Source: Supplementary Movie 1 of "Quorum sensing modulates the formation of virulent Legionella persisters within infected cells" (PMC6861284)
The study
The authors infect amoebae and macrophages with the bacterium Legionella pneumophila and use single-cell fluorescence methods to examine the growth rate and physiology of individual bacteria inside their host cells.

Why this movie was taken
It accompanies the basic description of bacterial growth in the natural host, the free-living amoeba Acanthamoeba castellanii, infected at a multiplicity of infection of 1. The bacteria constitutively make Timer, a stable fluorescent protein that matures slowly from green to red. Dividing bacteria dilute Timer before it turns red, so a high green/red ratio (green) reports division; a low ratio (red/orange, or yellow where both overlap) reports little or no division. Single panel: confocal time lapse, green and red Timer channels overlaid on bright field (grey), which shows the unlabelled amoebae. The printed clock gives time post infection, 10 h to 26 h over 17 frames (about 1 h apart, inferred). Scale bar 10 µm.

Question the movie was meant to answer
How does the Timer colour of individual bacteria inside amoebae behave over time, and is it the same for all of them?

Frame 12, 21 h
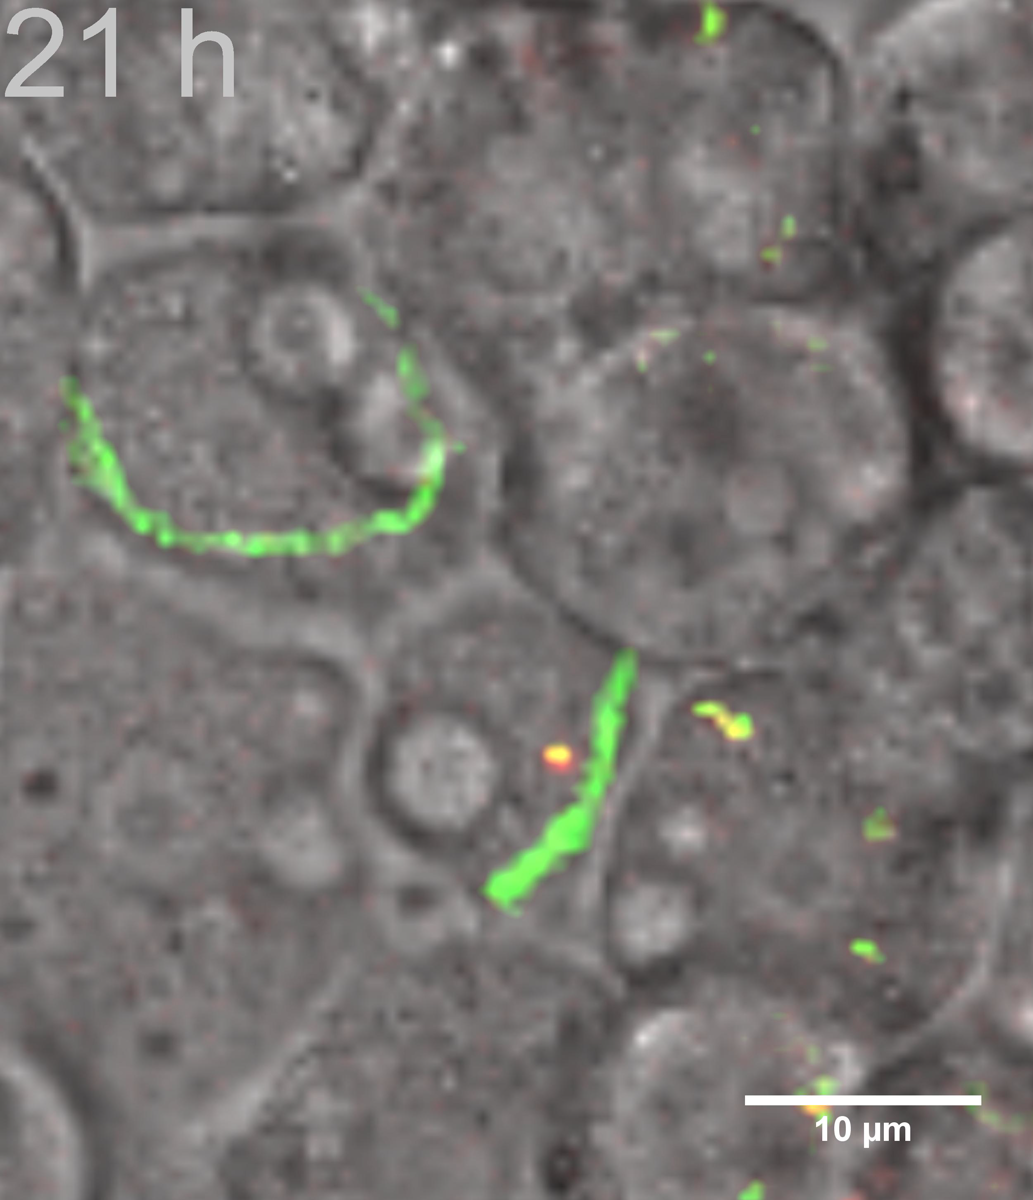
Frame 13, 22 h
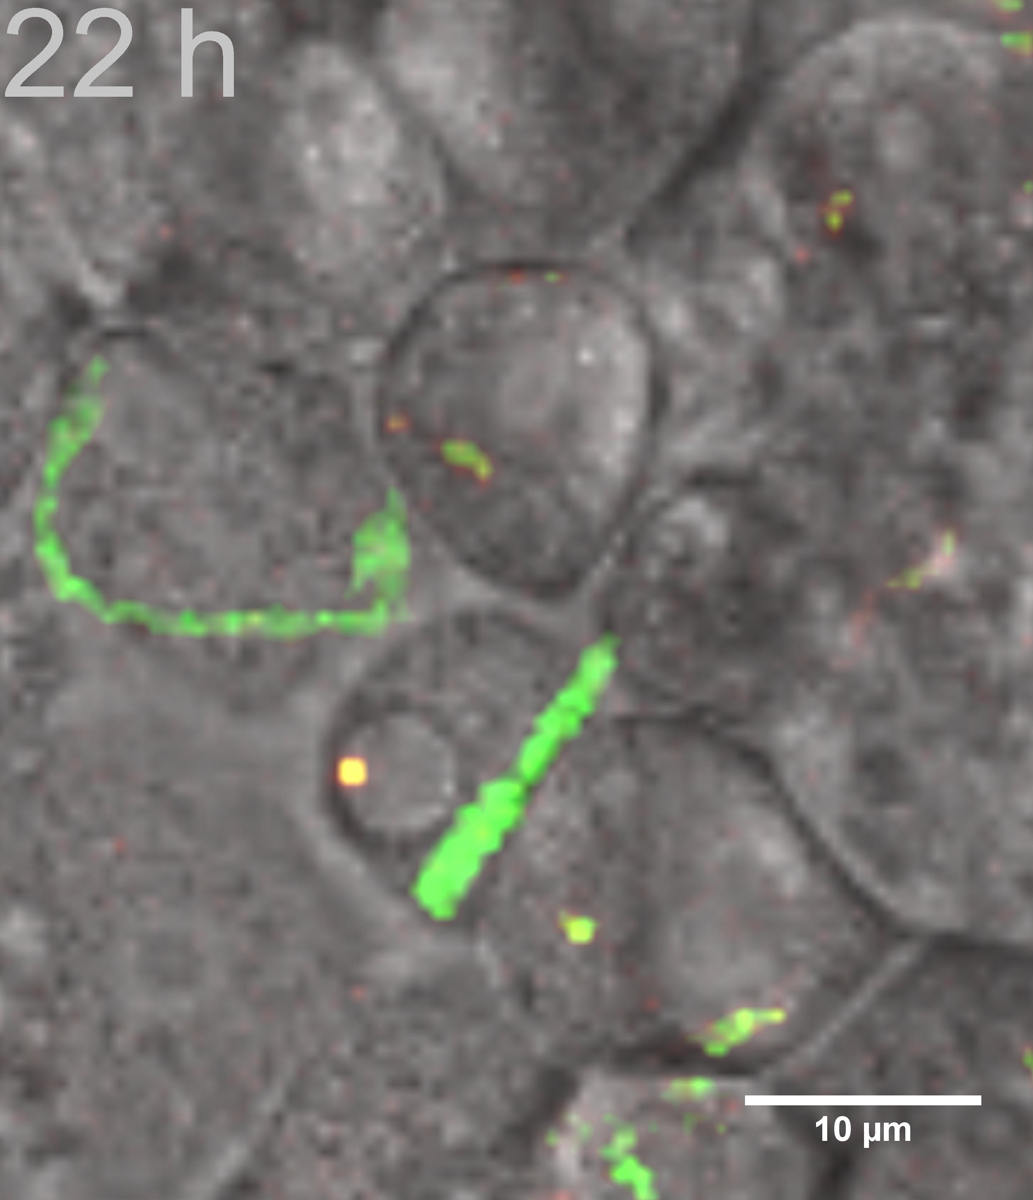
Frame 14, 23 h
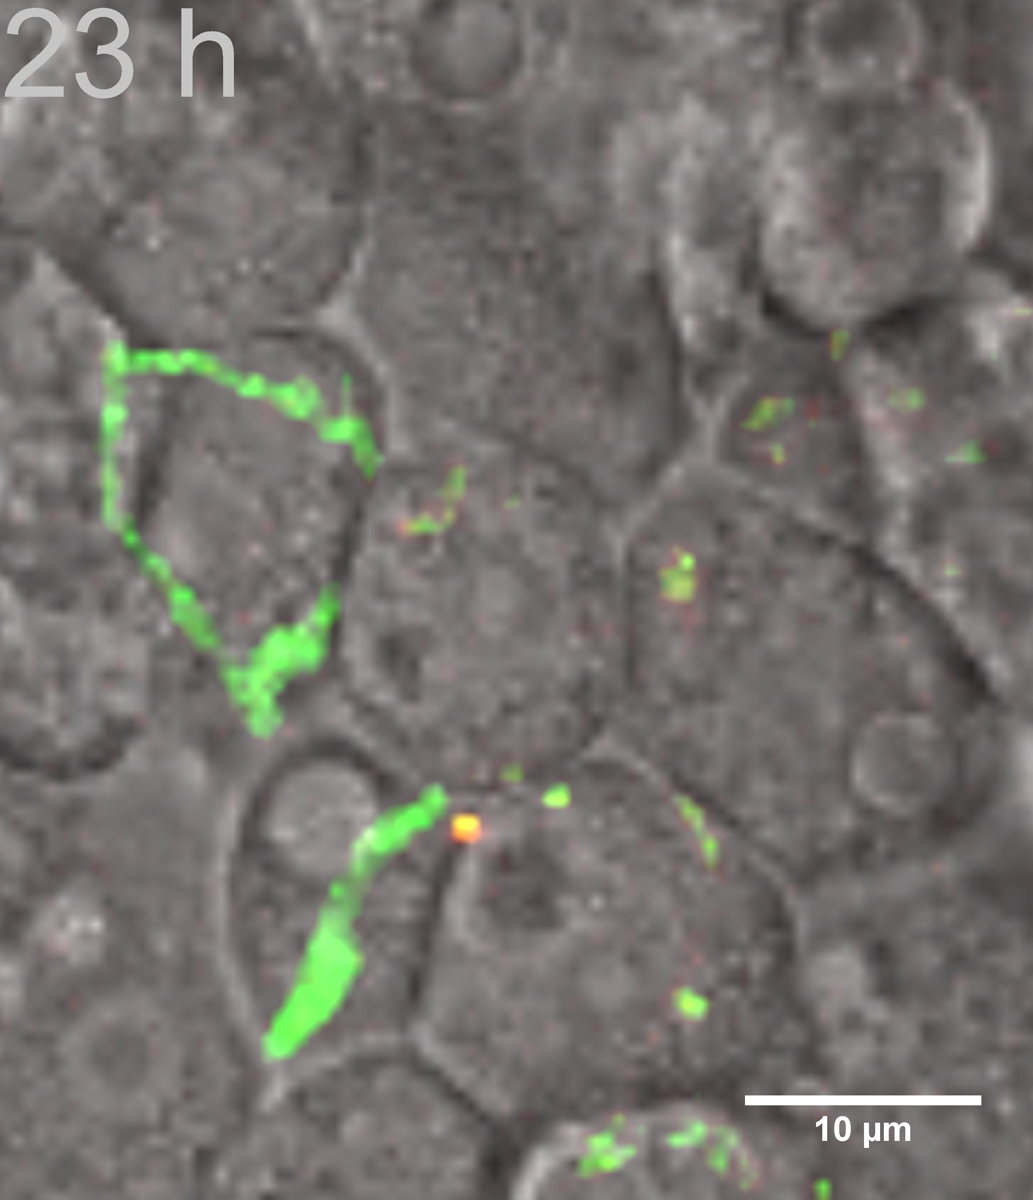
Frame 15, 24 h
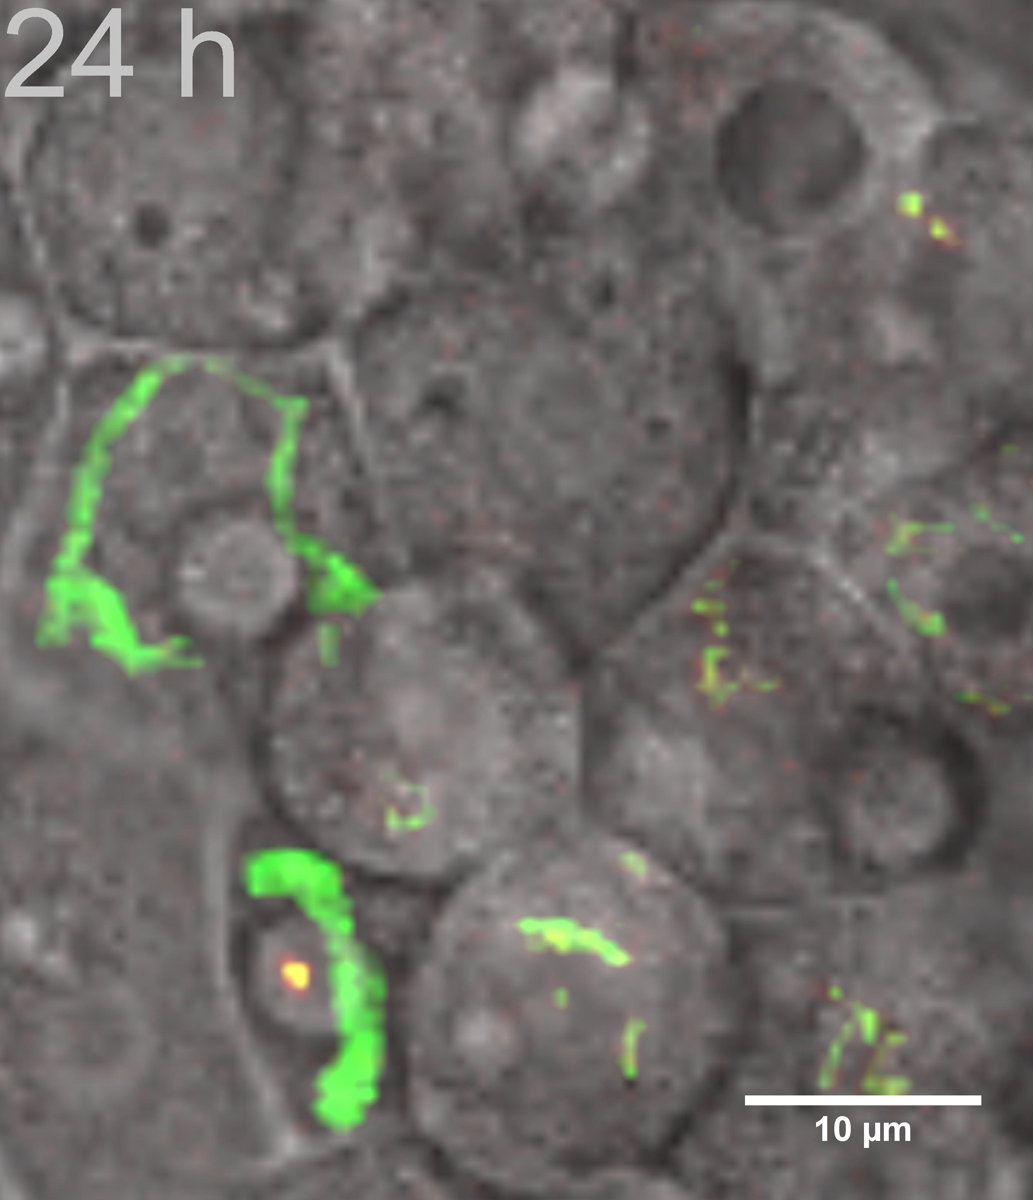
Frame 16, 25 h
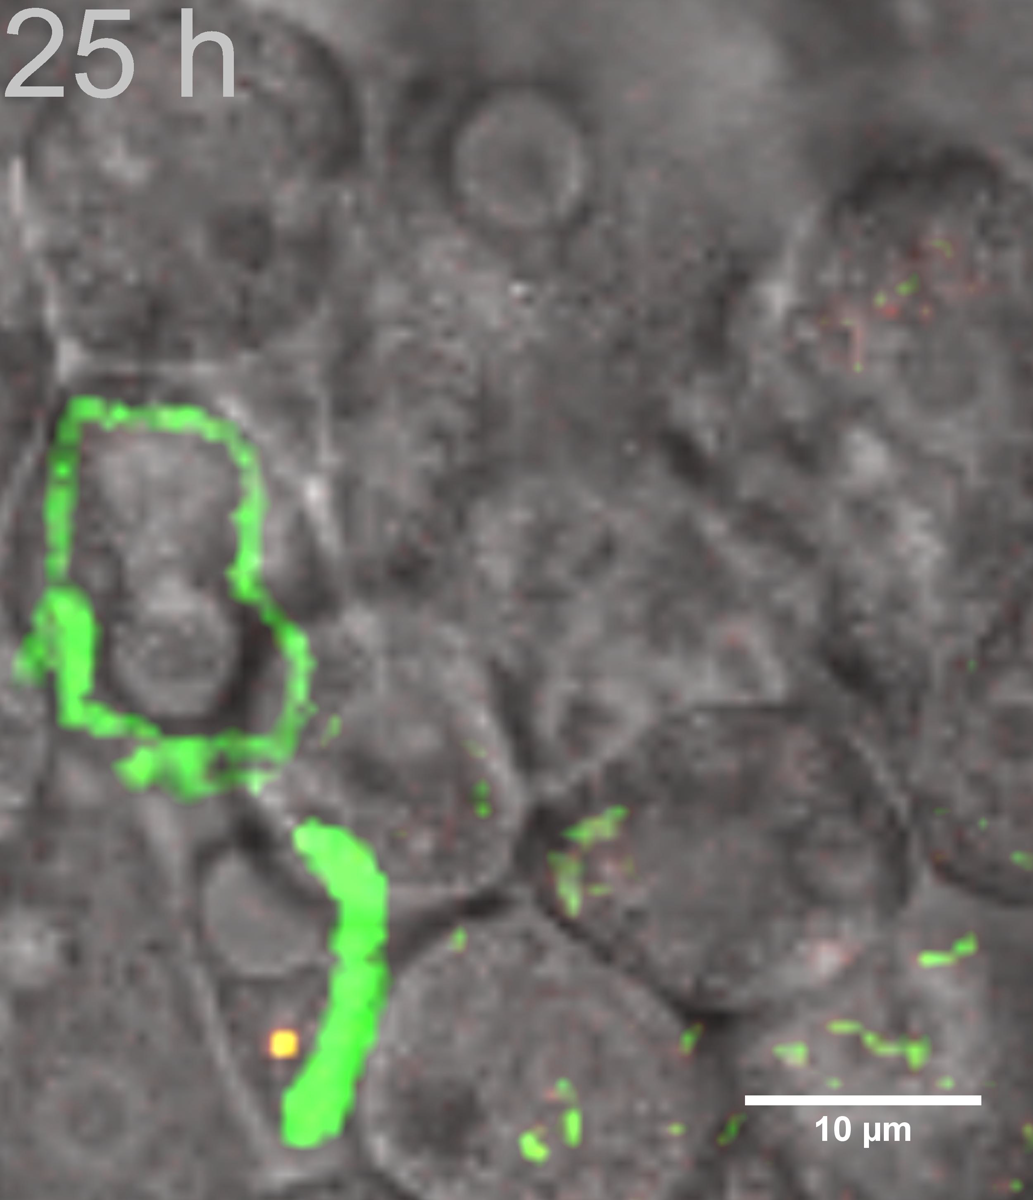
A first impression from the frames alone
One fast lineage spreads as a thin contour that encloses host contents, including a clear vacuole. Seen: the lineage follows the host outline at 20–22 h, nearly encircles its interior at 23 h, and at 25 h forms an almost closed loop around the clear vacuole and surrounding cytoplasm, much of it only about one bacterium thick. Because a host organelle lies inside the loop in this plane, the interior is not simply the lumen of one large bacterial vacuole. Inference: the vacuole may be a cup or shell wrapped around central cytoplasm, shaped by cortical cytoskeleton, cortical ER or exclusion from the crowded centre. This differs from the rounded vacuole usually drawn for this pathogen and from the thick bar in the ovoid amoeba.

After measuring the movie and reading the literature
Legionella colony grows as a thin ring
In one filmed amoeba, a dividing Legionella colony lengthened while staying about one bacterium thick until, in the imaged plane, it ringed a clear host vacuole and cytoplasm, whereas the other bright colony thickened into a bar.

What cannot be tested comes first: the movie is one plane, hourly, with no membrane, ER or actin marker. Whether the ring is a sheet or a file, one vacuole or several, and what shapes it, remain open.

What is seen: in the upper amoeba a green, fast-dividing Legionella lineage is a thin streak at 16 h, an arc at 18-22 h, and an almost closed ring at 25 h. Its coverage around the best interior point rises from 140 to 360 degrees and its in-plane area about twelvefold, while median width stays at 0.5-0.9 µm. The second bright lineage also starts thin but becomes a bar 2.5 µm wide. The difference at 25 h holds at every threshold tried, although the bar is more saturated. A ring therefore occurs in 1 of 2 lineages followed to 25 h, and 1 of 5 with Movie 2.

What went against the claim: strict closure holds at two of four thresholds. At the higher two the line breaks into 9-15 pieces, and at 17-24 h it is already 3-6 pieces at the middle threshold. Part of the ring is thicker than one bacterium. It runs near the host edge at 20-22 h but is inset later, and the enclosed body sometimes has its own dark edge. Movie 2 shows open thin arcs in 2 of 3 young colonies by eye, and no ring.

A clear vacuole, probably contractile, lies on the concave side and then inside the ring with granular cytoplasm. This makes it unlikely that the inside is the lumen of one large bacterial vacuole, though bright field does not prove enclosure in depth.

The best reading is a flattened curved compartment pushed around the central cytoplasm (about 0.5, inferred). Aligned separate vacuoles (0.2), a bent file (0.15) and bacteria between overlapping bodies (0.1) are live rivals. Among fixed A. castellanii panels in the paper, about 6 of 12 contain arcs or crescents, the rest bars, mats or masses. These were scored by eye and unblinded. The macrophages of Fig. 6 show compact masses, but that is another host.

Supplementary Fig. 2a prints this very ring, with a legend only about colour. The paper thus shows the shape without describing it in what I read. The nearest other paper opened, cryo-tomography in the same host, stops near 3 h. The most relevant follow-up was unavailable. What is left as new is modest: one measured example, and a reading that a z-stack with a vacuole marker would settle.

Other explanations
(1) Several separate vacuoles aligned around the periphery, 0.2: supported by 3-6 pieces at 17-24 h and 9-15 at high threshold at 25 h; against, continuous lengthening of one 16 h streak and a single piece at thresholds 30-50 at 25 h. (2) A bent file or tube lying in the plane, 0.15: fits the width; against, the line stays in view in hourly frames, and mats exist in other cells. (3) Bacteria between two overlapping or engulfed bodies, or around a shrunken host body, 0.1: dark inner edge at 23 and 25 h; against, host outline visible outside the arc at 20-22 h. (4) Rounded vacuole with bacteria on its wall, 0.03: against, the inside holds granular cytoplasm and an optically clear organelle. (5) Threshold, saturation or encoding artefact for the arc as a whole, 0.02: the width contrast holds at all thresholds, but strict closure does not. Separate caveat: bright field is deeper in focus than confocal, so the clear vacuole may sit above or below the ring.

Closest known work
Nearest opened: PMC6861284 (source), which prints the same ring without describing it. Left as new: the reading in words and the measurement of extension without thickening in 1 of 2 lineages. Next: PMC8510526 (opened, passages): cryo-tomography of the vacuole in A. castellanii up to about 3 h, tight to spacious; same host, too early for colony shape. PMC5091012 (opened, passages): infected A. castellanii round up and move less; no ring in passages read, videos not seen. PMC5840211 (review, opened, passages): tight to spacious vacuole; no ring or sheet. PMC11237717 (opened, passages): same Timer in A. castellanii at 20 h; images not seen. PMC3777869 (opened, passages): microtubule-dependent vacuole movement; possible mechanism, no ring. PMC8419707 (Striednig 2021, subpopulation at the vacuole periphery): not available, the main unread paper. PMC6067846 (atlastin, vacuole expansion): search entry only, not opened. Older electron microscopy was not reached.

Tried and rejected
My first draft called the closure threshold-stable: withdrawn, it fails at 80 and 100. Closed ring at 23 or 24 h: rejected at every threshold. Uniform one-bacterium thickness: rejected, 41% of the 25 h skeleton exceeds 1 µm. Strictly cortical course: rejected at 24-25 h. Ring in Movie 2: not found; the Movie 2 measurement in a check was cut short, so those colonies are scored by eye. Uniqueness to this cell: rejected for arcs. Native pixel size: uninformative. Supplement keyword search: no match.

